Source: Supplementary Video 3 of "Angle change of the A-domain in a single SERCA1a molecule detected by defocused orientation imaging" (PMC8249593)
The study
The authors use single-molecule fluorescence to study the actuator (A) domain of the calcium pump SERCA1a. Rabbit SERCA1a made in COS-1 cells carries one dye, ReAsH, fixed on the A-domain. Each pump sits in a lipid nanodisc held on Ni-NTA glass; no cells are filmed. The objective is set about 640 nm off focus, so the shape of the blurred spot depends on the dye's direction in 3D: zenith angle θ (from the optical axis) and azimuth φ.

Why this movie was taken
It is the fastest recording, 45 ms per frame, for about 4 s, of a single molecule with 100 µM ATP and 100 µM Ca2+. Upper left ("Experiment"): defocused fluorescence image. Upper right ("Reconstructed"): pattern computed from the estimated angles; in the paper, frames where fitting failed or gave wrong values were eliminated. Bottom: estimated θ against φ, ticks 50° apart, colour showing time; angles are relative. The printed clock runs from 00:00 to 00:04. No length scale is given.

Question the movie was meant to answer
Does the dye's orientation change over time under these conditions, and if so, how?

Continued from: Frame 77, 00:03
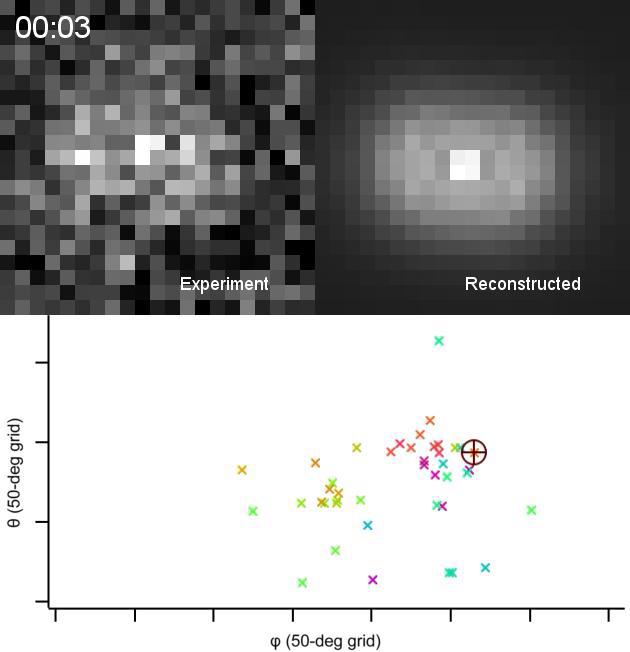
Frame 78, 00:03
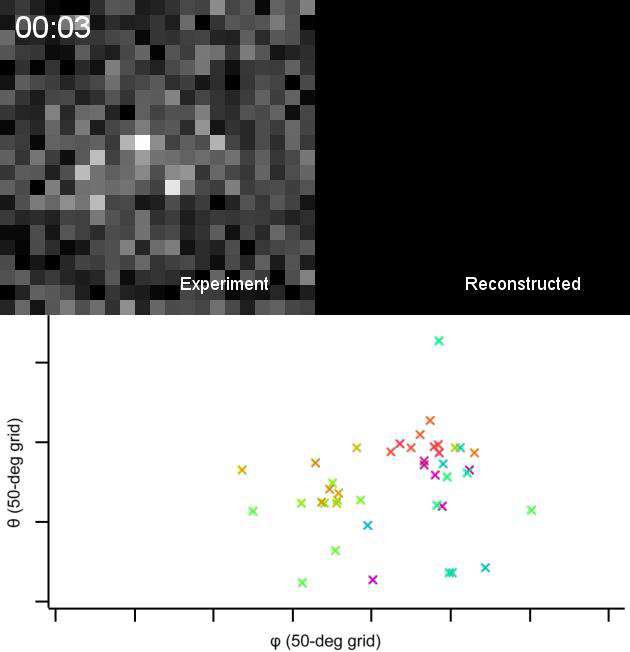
The pump's A-domain gives no angle in this exposure, so its swing back to the first orientation gains only weak support. The dye has dimmed to less than half its previous light but is still emitting: a haze persists with a few bright pixels spread to both sides of the centre, and the upright arc of the second orientation does not reappear. The faint pattern leans toward the first orientation, as expected if the domain stayed where it was last measured.

The dimming may come from a dark state that filled part of the exposure. Few photons make a failed fit more likely, although exposures about this dim have been accepted before, so a rejected fit is equally possible. The return still rests on one accepted direction plus the raw patterns on either side of it.

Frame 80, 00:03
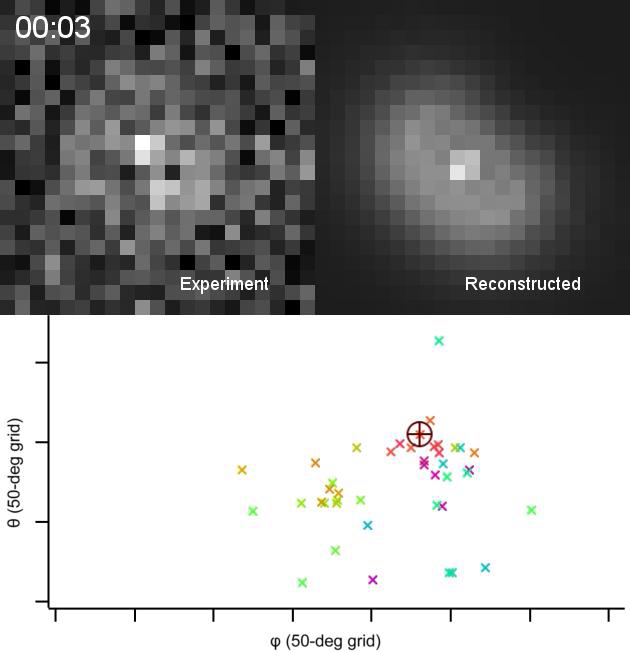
The pump's A-domain now reads near its first orientation again, so the return swing no longer rests on one accepted angle. After the unfitted exposure, its dye gives two consecutive directions in the higher-φ group, about 6° apart in φ and 9° in θ. The first comes from weak signal. The second is bright, with a centre and lobes along the original diagonal, but its raw pattern fits the two poses about equally well, so these angles support the return without proving it.

Both lie about 30° lower in φ than the first return angle, which may have been an overshoot or fitting error. Measured against the middle of the second group, the A-domain's turn is now about 60° in φ and 40° in θ. The swing probably includes real tilt as well as rotation in φ, or the disc is not flat.

Revisiting a pose favours reversible A-domain motion over a disc that turned and stuck, though a disc rotating back would look alike. It does not prove a completed ATP cycle.

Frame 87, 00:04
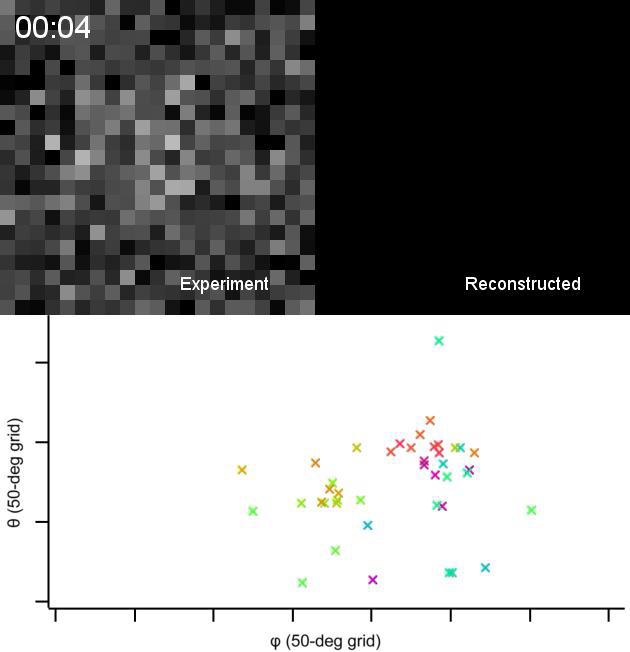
The pump's A-domain is now dwelling in its higher-φ orientation, so the return swing was lasting and not a flicker. Over about 0.3 s its dye gives six consecutive accepted directions, all within about 30° in φ and 6° in θ. The brighter exposures support them, with a bright centre and lobes along the original diagonal that match this pose and not the second one. φ moves down, up by nearly 30°, then down again without approaching the second orientation, so this is domain wobble, nanodisc rocking or fitting error.

Averaged over this dwell, the turn from the second group is about 55° in φ and 30° in θ, or roughly 65° in three dimensions. The pose sits 10–15° from the early one in each angle, so it is probably the same state, but an exact match is unproven.

The dye then dims to a faint central haze and the angle is lost. With few or no later time codes left, this could be another dark state or the start of permanent bleaching. The record favours reversible A-domain motion between two poses, without showing that each swing was an ATP-driven cycle.

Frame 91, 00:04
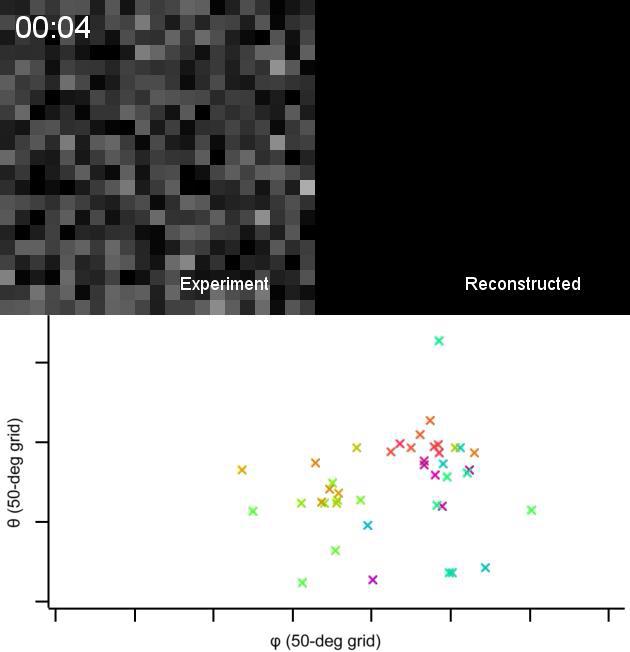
The pump's A-domain is out of view again because its ReAsH dye has gone dark, so its last measured position is the higher-φ pose. The faint central haze falls to background within one exposure and stays there for four, about 0.2 s, with isolated bright pixels that change place and never form lobes. This dye recovered from a gap of about 1.2 s earlier, so permanent bleaching cannot be told from another reversible dark state. The loss says nothing about whether the pump stopped, and the length of its final dwell is unknown.

Across the record, the dye's direction does change: it mostly wobbles within two preferred orientations, probably makes one brief excursion back, and later makes one well-supported lasting return, quick compared with the dwells. That fits reversible A-domain swinging, though nanodisc rotation is not excluded. Dark periods could hide further swings, so the visible changes cannot give a turnover rate or be tied to one ATP-driven cycle.

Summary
SERCA1a binds two cytosolic Ca2+, is phosphorylated by ATP, and, as known from crystal structures, turns its A-domain by about 90° during E1P to E2P (PMC8501872). This helps open the lumenal gate and positions the TGES loop for dephosphorylation; the domain then resets. Here a ReAsH dye on the A-domain of one nanodisc-held pump reports its direction. At 00:00 the dye stays in a higher-φ pose, wobbling over about 25–30°, with one near-axial outlier that its raw image does not support. It then goes dark for about 1.2 s, until late in 00:01, and re-emerges with group angles mixed with misfits. During a second fade in 00:02 it moves, unseen, to a second pose about 70° lower in φ and 15° lower in θ. It holds this into 00:03, apart from short dark spells and a probable excursion of about 0.1 s back toward higher φ. Later in 00:03 it turns back within one or two exposures, by about 55° in φ and 30° in θ, and dwells there into 00:04 before going dark again. Both turns are about 65–70° in three dimensions. The simplest account is reversible A-domain swinging with unequal, partly hidden dwells. Enzyme states, turnover rate and ATP dependence cannot be read from this record.

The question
Partly. The dye's orientation does change: it wobbles within two preferred directions and switches between them. The best evidence is in 00:03: a run of four consecutive lower-φ exposures, then a bright unfitted exposure whose raw pattern already matches the higher-φ pose, then higher-φ angles that persist into 00:04. The first switch was hidden by a fade in 00:02. About half the exposures give no accepted angle, and several of these were as bright as fitted ones, so failed fits as well as darkness hide the pump. The movie shows one round trip and one probable brief excursion by one molecule. Clustered φ values, about 80° apart, also appear in the same study's recording at 1 µM ATP, where the pump stays in each group for many seconds; different molecules and frame times make this only a hint of ATP dependence. Nanodisc rotation is not excluded, and without a no-ATP comparison the movie cannot show that ATP drives the swings.

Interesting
1. In 00:03 the dye jumps to higher φ for about 0.1 s during the second dwell, and the raw pattern supports it. This could be an A-domain flicker that reverses without completing a cycle, or a fast full cycle. Moderate to low confidence, because only the first of its exposures is bright. Test with faster, brighter recordings, and with pumps locked by beryllium fluoride or thapsigargin, where flickers should become rarer.

2. The final higher-φ pose differs from the first by about 10–15° in each angle. It could be a neighbouring state, such as another E1 form, or slow nanodisc drift. Low confidence, since the scatter is similar. Test with a second fixed dye on the transmembrane region or scaffold protein, and compare Ca2+-bound, AMPPCP-bound and Ca2+-free pumps.

3. Seven accepted angles are near-axial, yet each raw spot resembles the ordinary poses more than a ring, and one comes from the brightest exposure of the first dwell. They are probably misfits and not an upright A-domain pose, and tilt is unlikely to explain the dark spells. Moderate confidence. Test by refitting simulated spots of known direction at the same light level, and by adding axial excitation, which should rescue tilt-related dimming but not true dye blinking.

